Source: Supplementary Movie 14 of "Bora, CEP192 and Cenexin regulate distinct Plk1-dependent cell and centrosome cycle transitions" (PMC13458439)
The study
The authors use siRNA to deplete three proteins that help activate Plk1 (Bora, Cep192 and Cenexin), singly or together, in human hTERT-RPE1 cells, and test what each does in the cell and centrosome cycles.

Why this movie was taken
It is one of a set of long-term recordings used to time S phase, here with Bora and Cep192 depleted together. Cells carry endogenously tagged mRuby-PCNA, whose nuclear pattern is used to stage cells: diffuse and low in G1, punctate in S phase, more uniform but brighter in G2. SiR-tubulin (microtubules) and SPY505-DNA (DNA) were also added. The colour key is not stated; red is probably PCNA, green tubulin and blue DNA. Single panel, widefield, one image every 10 min; the printed clock runs from 00:00 to 10:00 (read as h:min). Scale bar 5 µm. Which cell was scored is not marked.

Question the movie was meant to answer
How does the nuclear PCNA signal change over time in cells lacking both proteins, and how long does S phase last?

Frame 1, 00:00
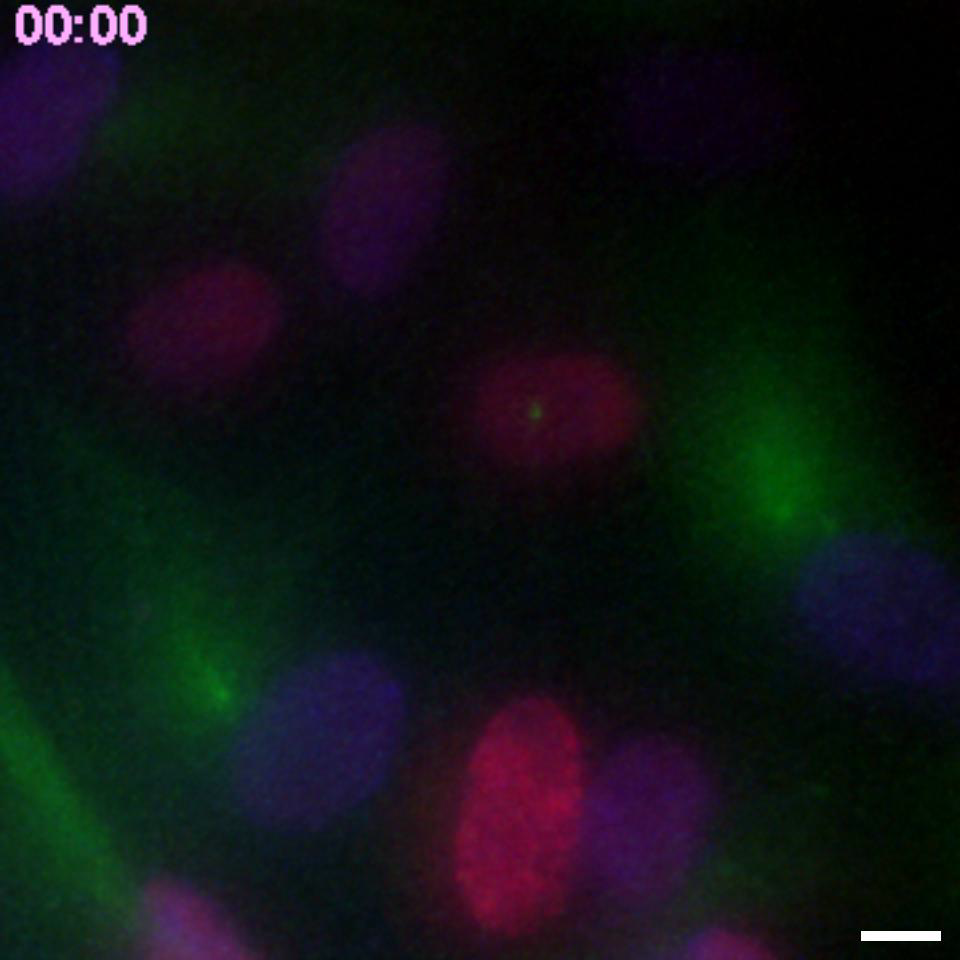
PCNA is the sliding clamp that encircles DNA and tethers polymerases at replication forks, so its nuclear pattern reports replication: diffuse and low in G1, gathered into foci in S phase, then bright and even in G2 once the clamps unload. Plk1 drives centrosome maturation and mitotic entry. From other work, Bora helps Aurora A activate Plk1 in the cytoplasm and nucleus, while Cep192 scaffolds that activation at centrosomes. With both depleted, the movie asks whether S phase still starts, runs and ends on a normal schedule.

These RPE1 cells are unsynchronised. All the clearly visible nuclei are smooth, intact interphase ovals, with no condensed chromosomes or spindle. One elongated nucleus in the lower centre holds far more PCNA than its neighbours, and that PCNA is gathered into many small, low-contrast foci spread through the nucleus. This fits early S phase better than G2, although one widefield frame cannot show that the foci persist. The central nucleus and the one to its upper left carry moderate, even PCNA, probably G1. Several others show mostly DNA stain and little PCNA, and the faintest, near the top right, has almost none; in RPE-1 cells, loss of mRuby-PCNA marks exit into quiescence (PMC5464964). Two low-PCNA cells focus microtubules at a point beside the nucleus, presumably the centrosome or the Golgi next to it, and a small tubulin spot over the central nucleus is probably its centrosome. So interphase microtubule organisation persists here, although the extent of depletion cannot be seen.

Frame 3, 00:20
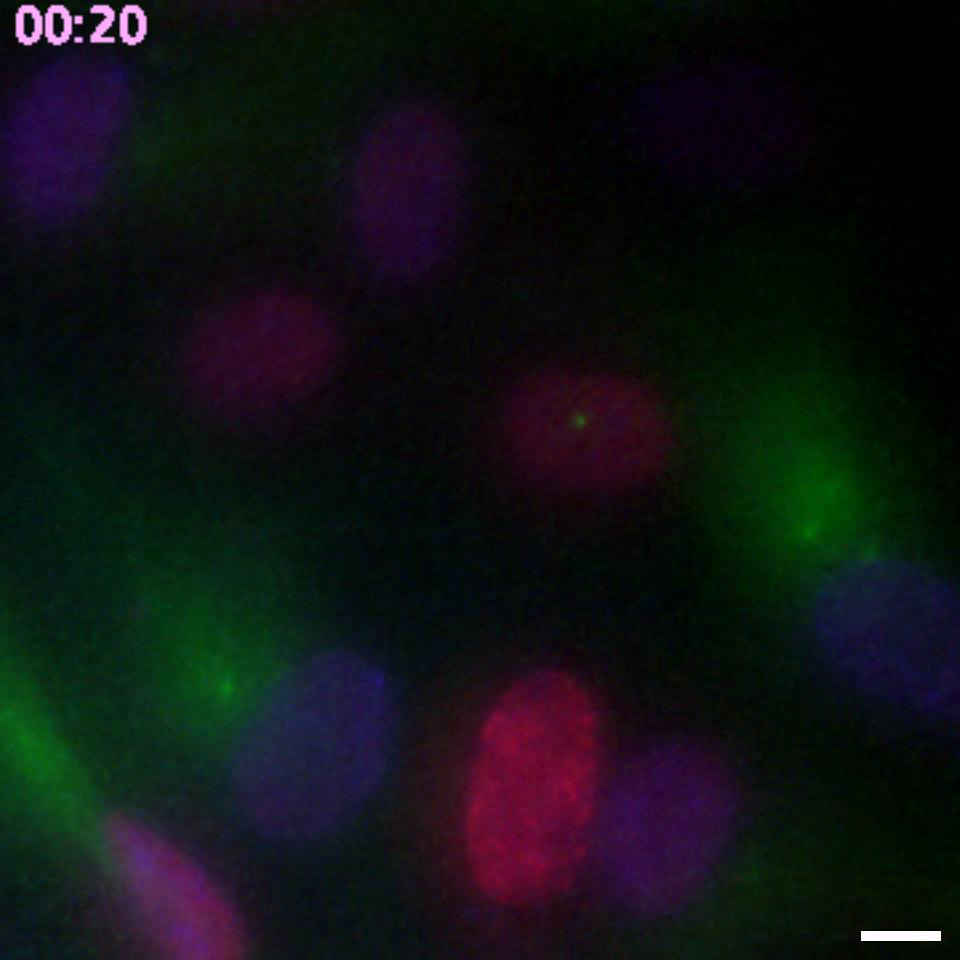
The cells stay in interphase over these 20 minutes, with no clear change of PCNA stage. The PCNA-rich nucleus keeps its high signal and its many fine foci, equally grainy at all three time points and partly holding their positions as the nucleus moves. Persistent small foci make early S phase more likely than G2, whose PCNA should be even. The central nucleus and its upper-left neighbour remain even and moderate in PCNA, with no foci to mark S-phase entry; their slight dimming could be focus or bleaching.

The cells are also crawling: several nuclei shift by a few micrometres in different directions, while the low-PCNA nucleus at lower left barely moves, so stage drift alone cannot explain it. The tubulin spot over the central nucleus travels with that nucleus through all three time points, strengthening its reading as a centrosome. The perinuclear foci in the two low-PCNA cells also persist, so interphase microtubule focusing continues in these cells.

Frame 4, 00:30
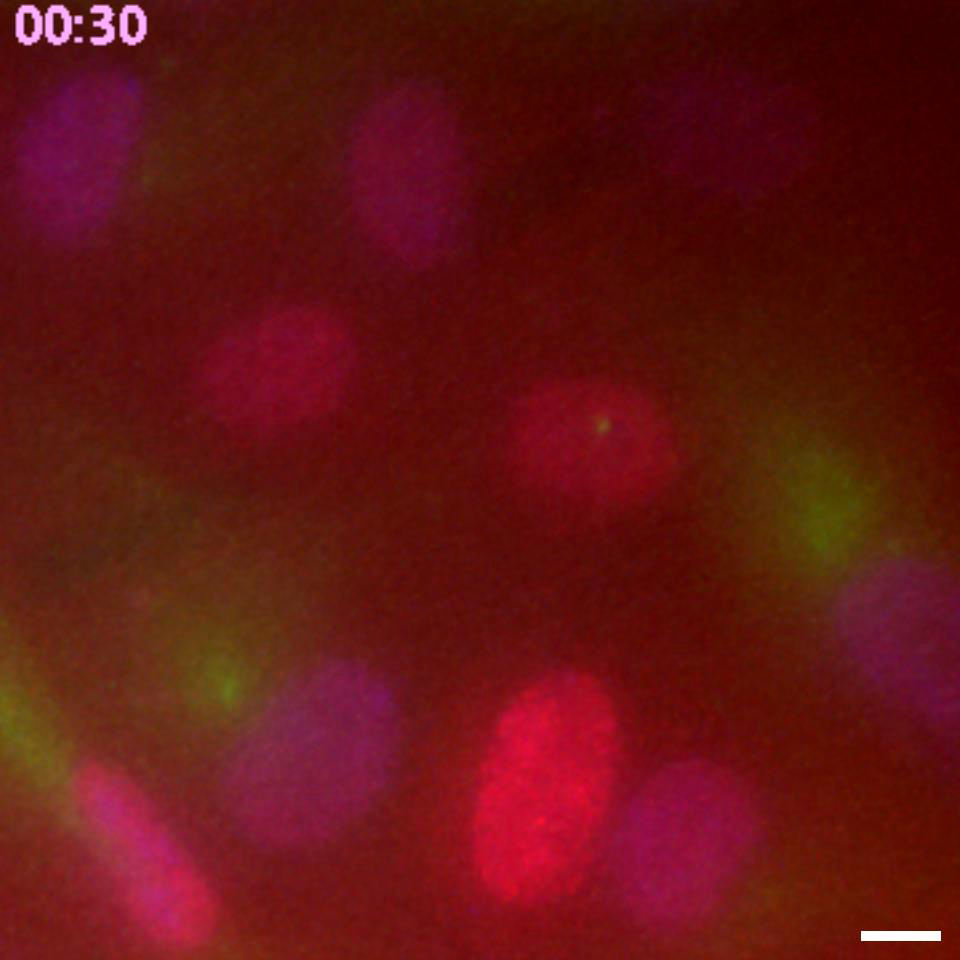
The cells remain in interphase, and no nucleus visibly changes replication stage. PCNA appears to jump everywhere, but the signal rises between and outside the nuclei too, so this is a brighter acquisition or background rather than new PCNA; ten minutes of synthesis would not raise every cell at once. The ranking of nuclei holds: the PCNA-rich nucleus is still highest, and once the shared background is discounted its many fine foci are as distinct as before, so it is still probably in S phase. The central nucleus and its upper-left neighbour stay even, with no sign of S-phase entry.

The slender nucleus at lower left, now more fully in view, also carries substantial PCNA and has moved about 3–4 µm, while the low-PCNA nucleus beside it barely shifts, so cells are still migrating independently. The central cell keeps its presumed centrosome over the nucleus; the right-hand cell's focus has blurred, probably by leaving the focal plane rather than disassembling.

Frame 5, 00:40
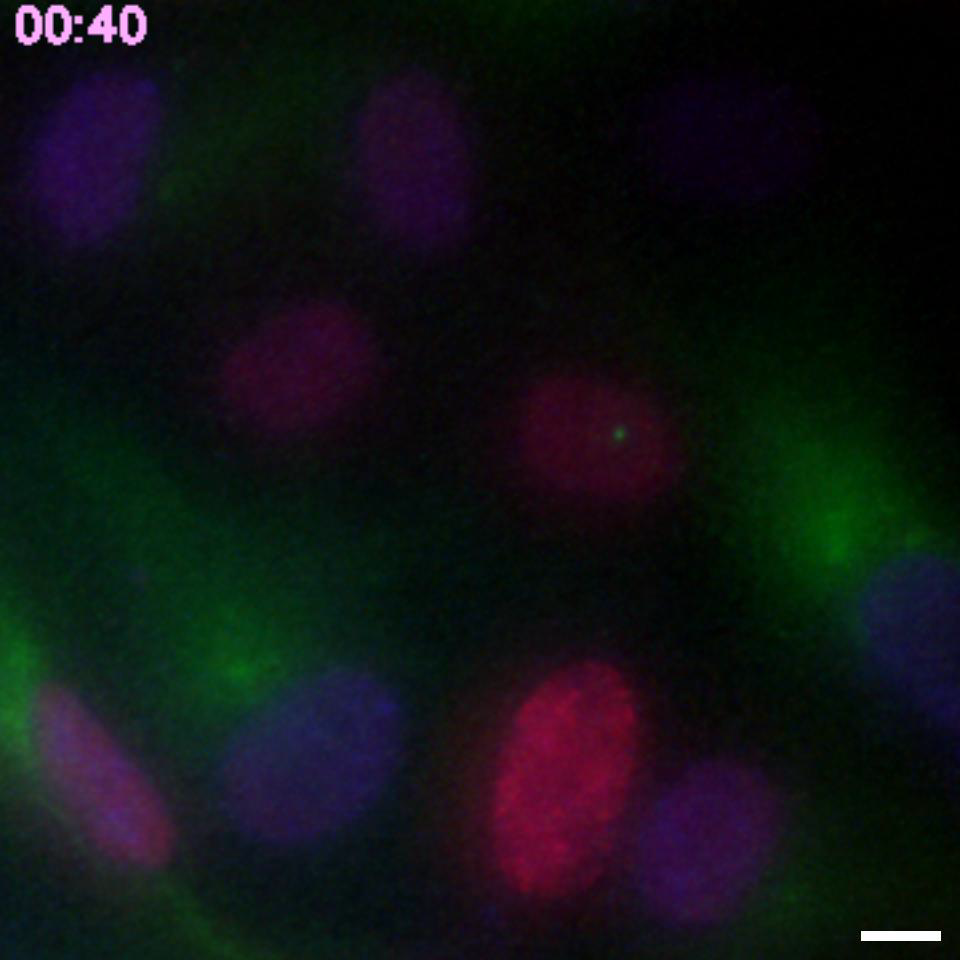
The cells remain in interphase, with no visible change of replication stage. PCNA has fallen back inside and outside every nucleus at once, which confirms that the rise at 00:30 was an imaging change rather than protein accumulation. The PCNA-rich nucleus still far exceeds its neighbours, and its fine foci are easier to see against the lower background. Many small sites that have lasted since 00:00 fit the scattered euchromatic forks of early S phase; G2 is unlikely. The central nucleus and its upper-left neighbour stay even, so neither shows S-phase entry.

The slender, PCNA-containing nucleus moves about 5–6 µm along its long axis, continuing in the direction it has been heading since it came into view, while the low-PCNA nucleus beside it hardly moves. The right-hand cell's tubulin focus is sharp again, supporting a focal shift rather than disassembly. The central cell's presumed centrosome persists over its nucleus, so interphase microtubule focusing continues despite the depletions.

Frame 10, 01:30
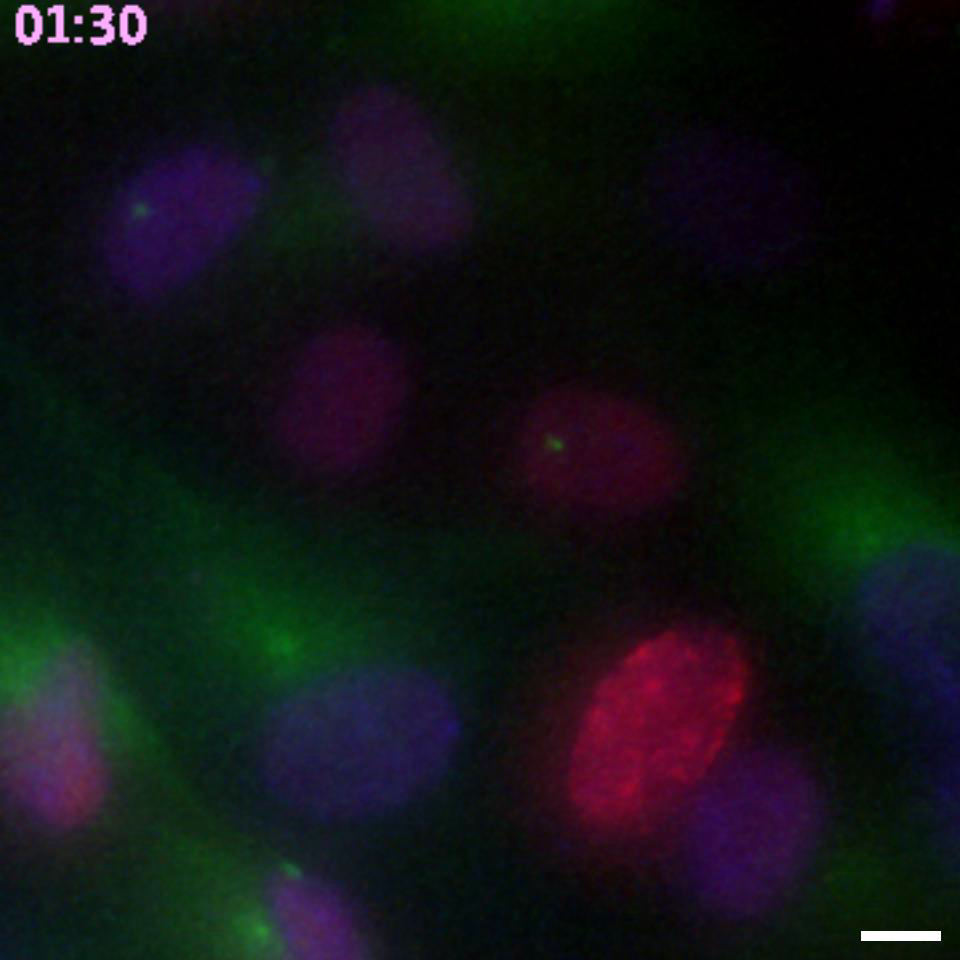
The PCNA-rich cell is replicating its DNA, which is now clear. From 00:50 its mottling sharpens into distinct PCNA foci, and from about 01:00 more of them line the nuclear edge. Foci persist in every later frame while the nucleus turns and migrates about 6–7 µm, so a momentary focus change is an unlikely explanation. In other mammalian cells, forks shift from many small sites in early S phase to the nucleolar surface and nuclear periphery later (PMC3447815). This cell is probably making that shift from early toward mid S, so its replication programme is advancing despite the depletions. Its S-phase start was not recorded. The other nuclei stay even, with no S-phase entry.

In the central cell, the presumed centrosome slides steadily about 4 µm across a nearly stationary nucleus, so it is not fixed to one nuclear site; motors pulling on its microtubules could do this. A similar tubulin spot appears over the upper-left nucleus at 01:20, probably its centrosome coming into focus.

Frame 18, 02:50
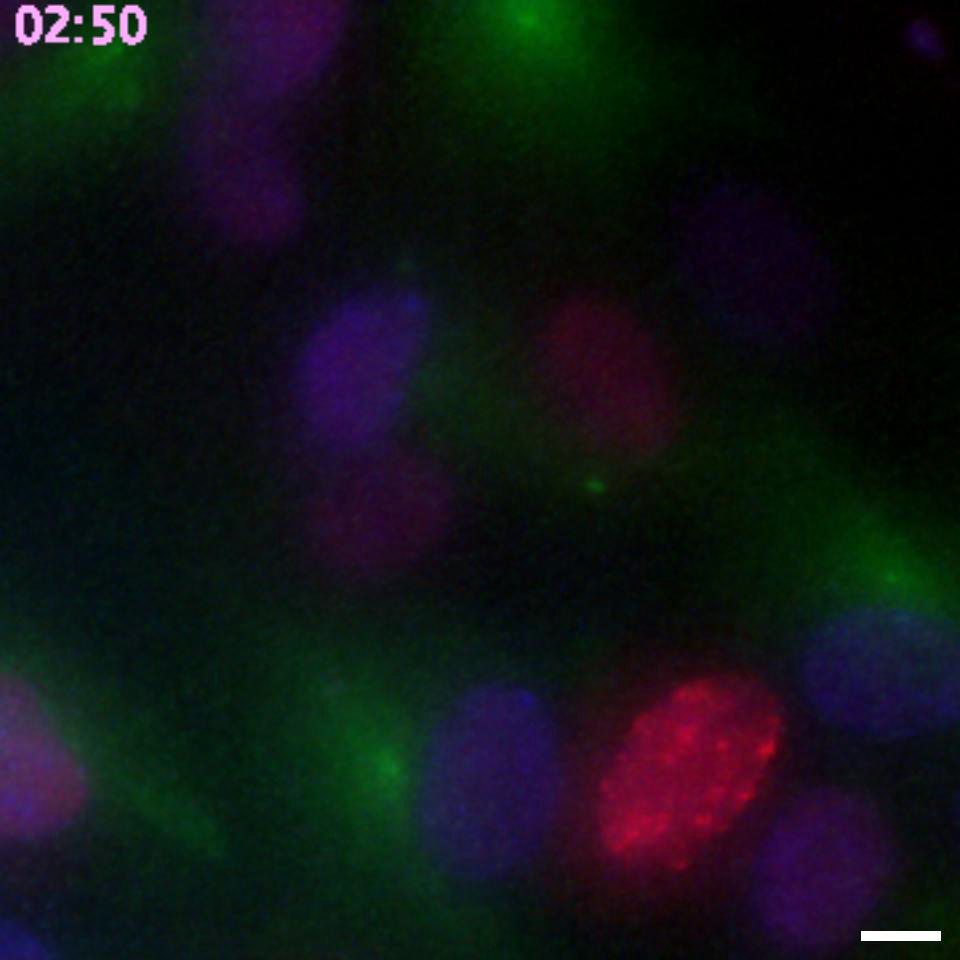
The PCNA-rich cell is still replicating and is probably in mid S phase. Its many fine sites give way to brighter PCNA foci, strongest along one nuclear edge from about 02:10, with a few interior clusters that may sit around nucleoli. In other mammalian cells, perinucleolar and peripheral chromatin replicates in such clusters after the fine early pattern (PMC3447815). Foci have now persisted for at least 2 h 50 min, a minimum because the start was missed, so loss of Bora and Cep192 has not stalled the programme so far. No other nucleus shows clear foci.

In the central cell, the presumed centrosome leaves the nuclear outline around 02:00–02:20 and ends roughly 2–3 µm outside it as the nucleus turns and moves away, so no tight tether holds them together. A cell passing along the lower edge carries two very bright tubulin foci about 3–6 µm apart, probably separated centrosomes, so some cells here still have strong ones. The low-PCNA cell at lower left, nearly stationary earlier, now migrates about 8 µm with its microtubule focus trailing the nucleus, so motility and microtubule focusing continue.

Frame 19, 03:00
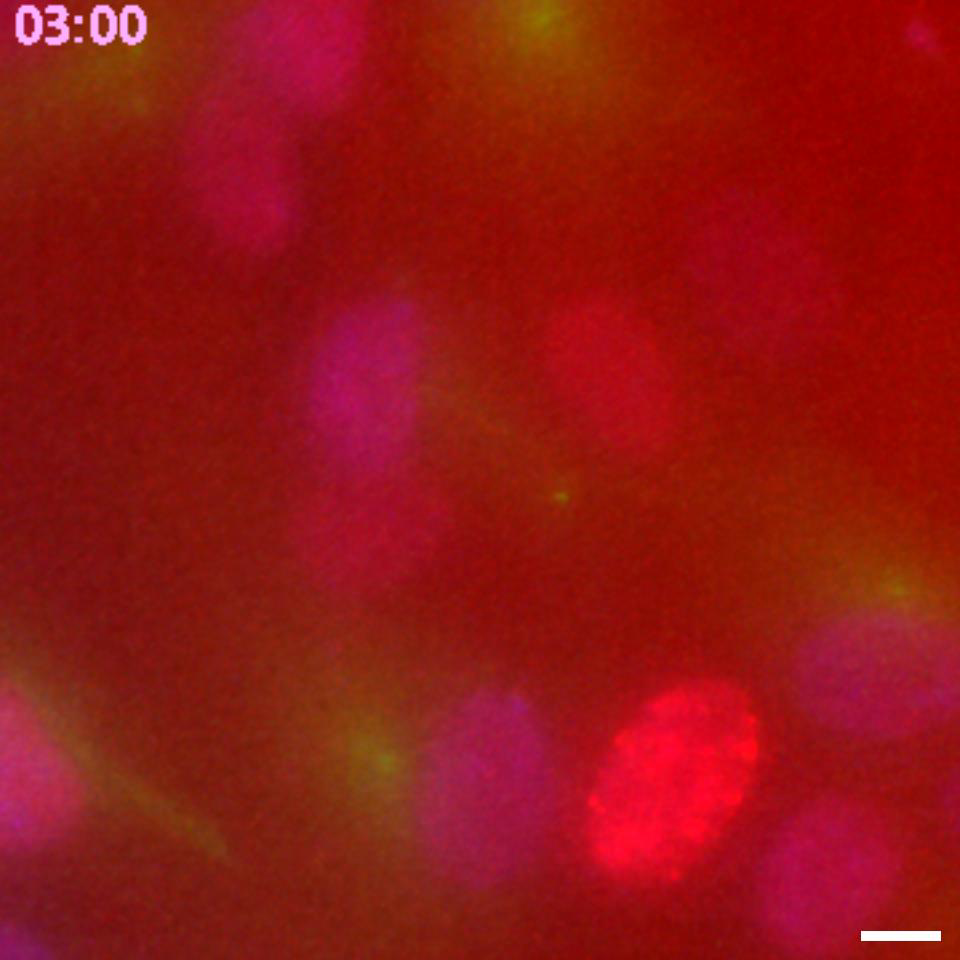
The PCNA-rich cell is still replicating: clusters of PCNA remain along both long edges of its nucleus, with weaker sites inside, as the nucleus drifts about 1 µm. The peripheral pattern fits mid S phase, and the observed focal phase reaches at least 3 h with no sign of the even G2 pattern. The interior foci stand out less, but the PCNA signal rises across the whole field, including cell-free areas, as it did at 00:30, so this is raised background that lowers contrast rather than clamp unloading. For the same reason, the other nuclei have not gained PCNA or entered S phase; none shows foci.

The central cell's presumed centrosome moves another 2 µm or so while its nucleus barely shifts, widening their separation. Nuclear movement therefore cannot explain this step; motor pulling on microtubules could. The spot now lies between several cells, so its assignment to the central cell is less secure.

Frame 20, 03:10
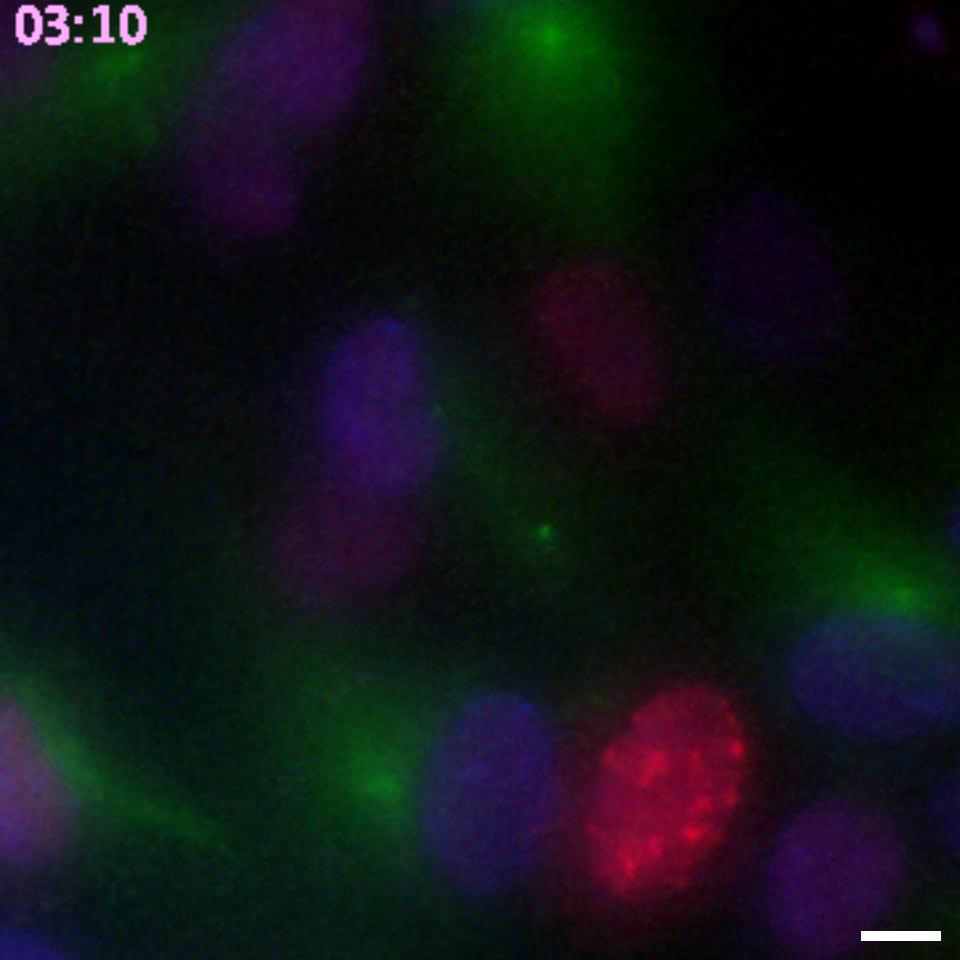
The PCNA-rich cell is still replicating, with a pattern typical of mid S phase. Several coarse PCNA clusters stand out inside the nucleus and along its edge, over a more even nuclear pool. They reappear as the raised PCNA background clears from the whole field, so the interior sites had been masked at 03:00 rather than lost. Clusters like these fit forks grouped in peripheral and probably perinucleolar heterochromatin. The focal phase now spans at least 3 h 10 min, with no even G2 pattern yet. The other nuclei dim together with the background and show no foci, so none has visibly entered S phase.

The central nucleus moves about 2 µm away from the tubulin spot while the spot moves a similar distance the opposite way. This further weakens its assignment as that cell's centrosome. A faint tubulin band runs from the spot toward the DNA-bright nucleus to its left, so it may belong to that cell instead.

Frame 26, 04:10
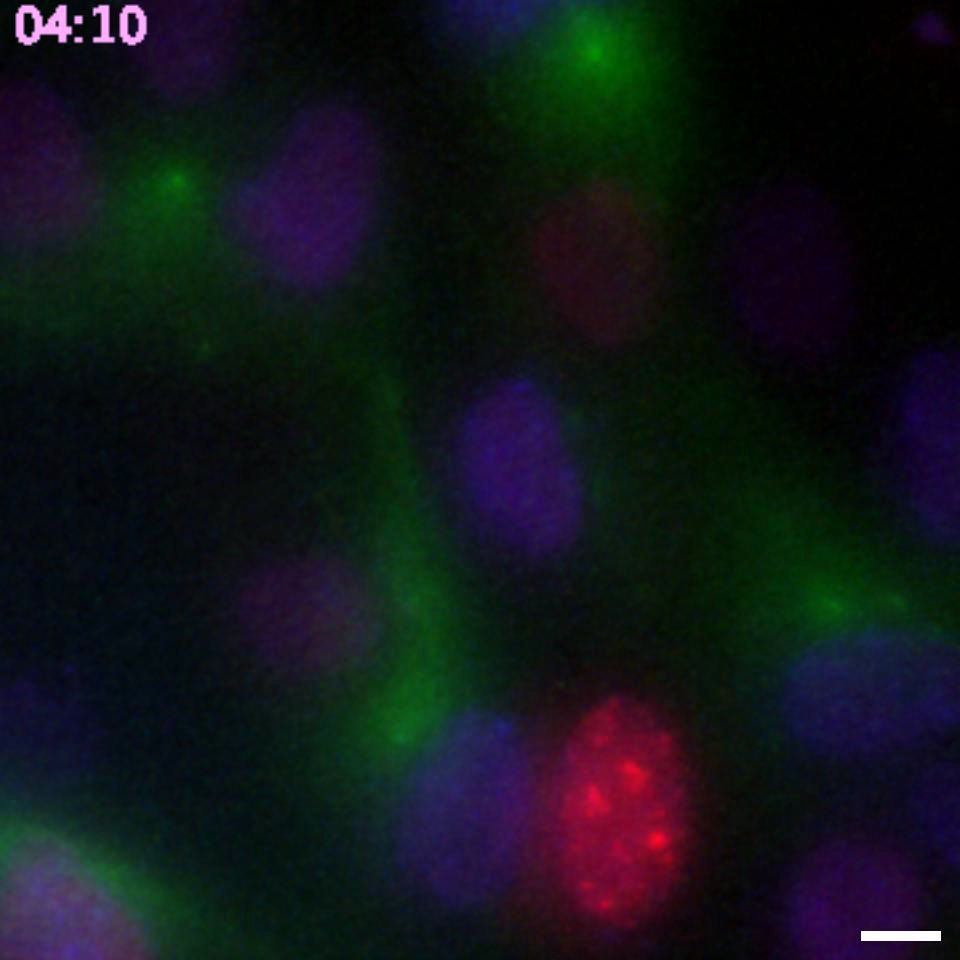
The PCNA-rich cell is still copying clustered chromatin, probably in mid S phase. Its peripheral PCNA clusters become less prominent, and a few large interior foci stand out among smaller ones while its nucleus turns upright; the turn itself could bring interior sites forward. Foci have lasted at least 4 h 10 min, and the even G2 pattern has not appeared. No other nucleus shows foci. The central nucleus has lost about a third of its PCNA since the start, while its DNA stain falls less and the replicating nucleus gains PCNA. General bleaching is therefore unlikely; it may be losing PCNA as cells leaving the cycle do, though focus could contribute.

The isolated tubulin spot probably belongs to the DNA-bright cell. Between 03:20 and 03:30 spot and nucleus jump about 5 and 8 µm in the same direction, then both nearly stop, while the central nucleus drifts the other way; the earlier central-cell assignment was therefore probably wrong. The spot fades by 03:50, probably out of focus.

The low-PCNA cell at lower left extends a long microtubule-rich process from about 03:50. The right-hand cell's two tubulin foci lie about 4 µm apart, either separated centrosomes or one from a neighbour.

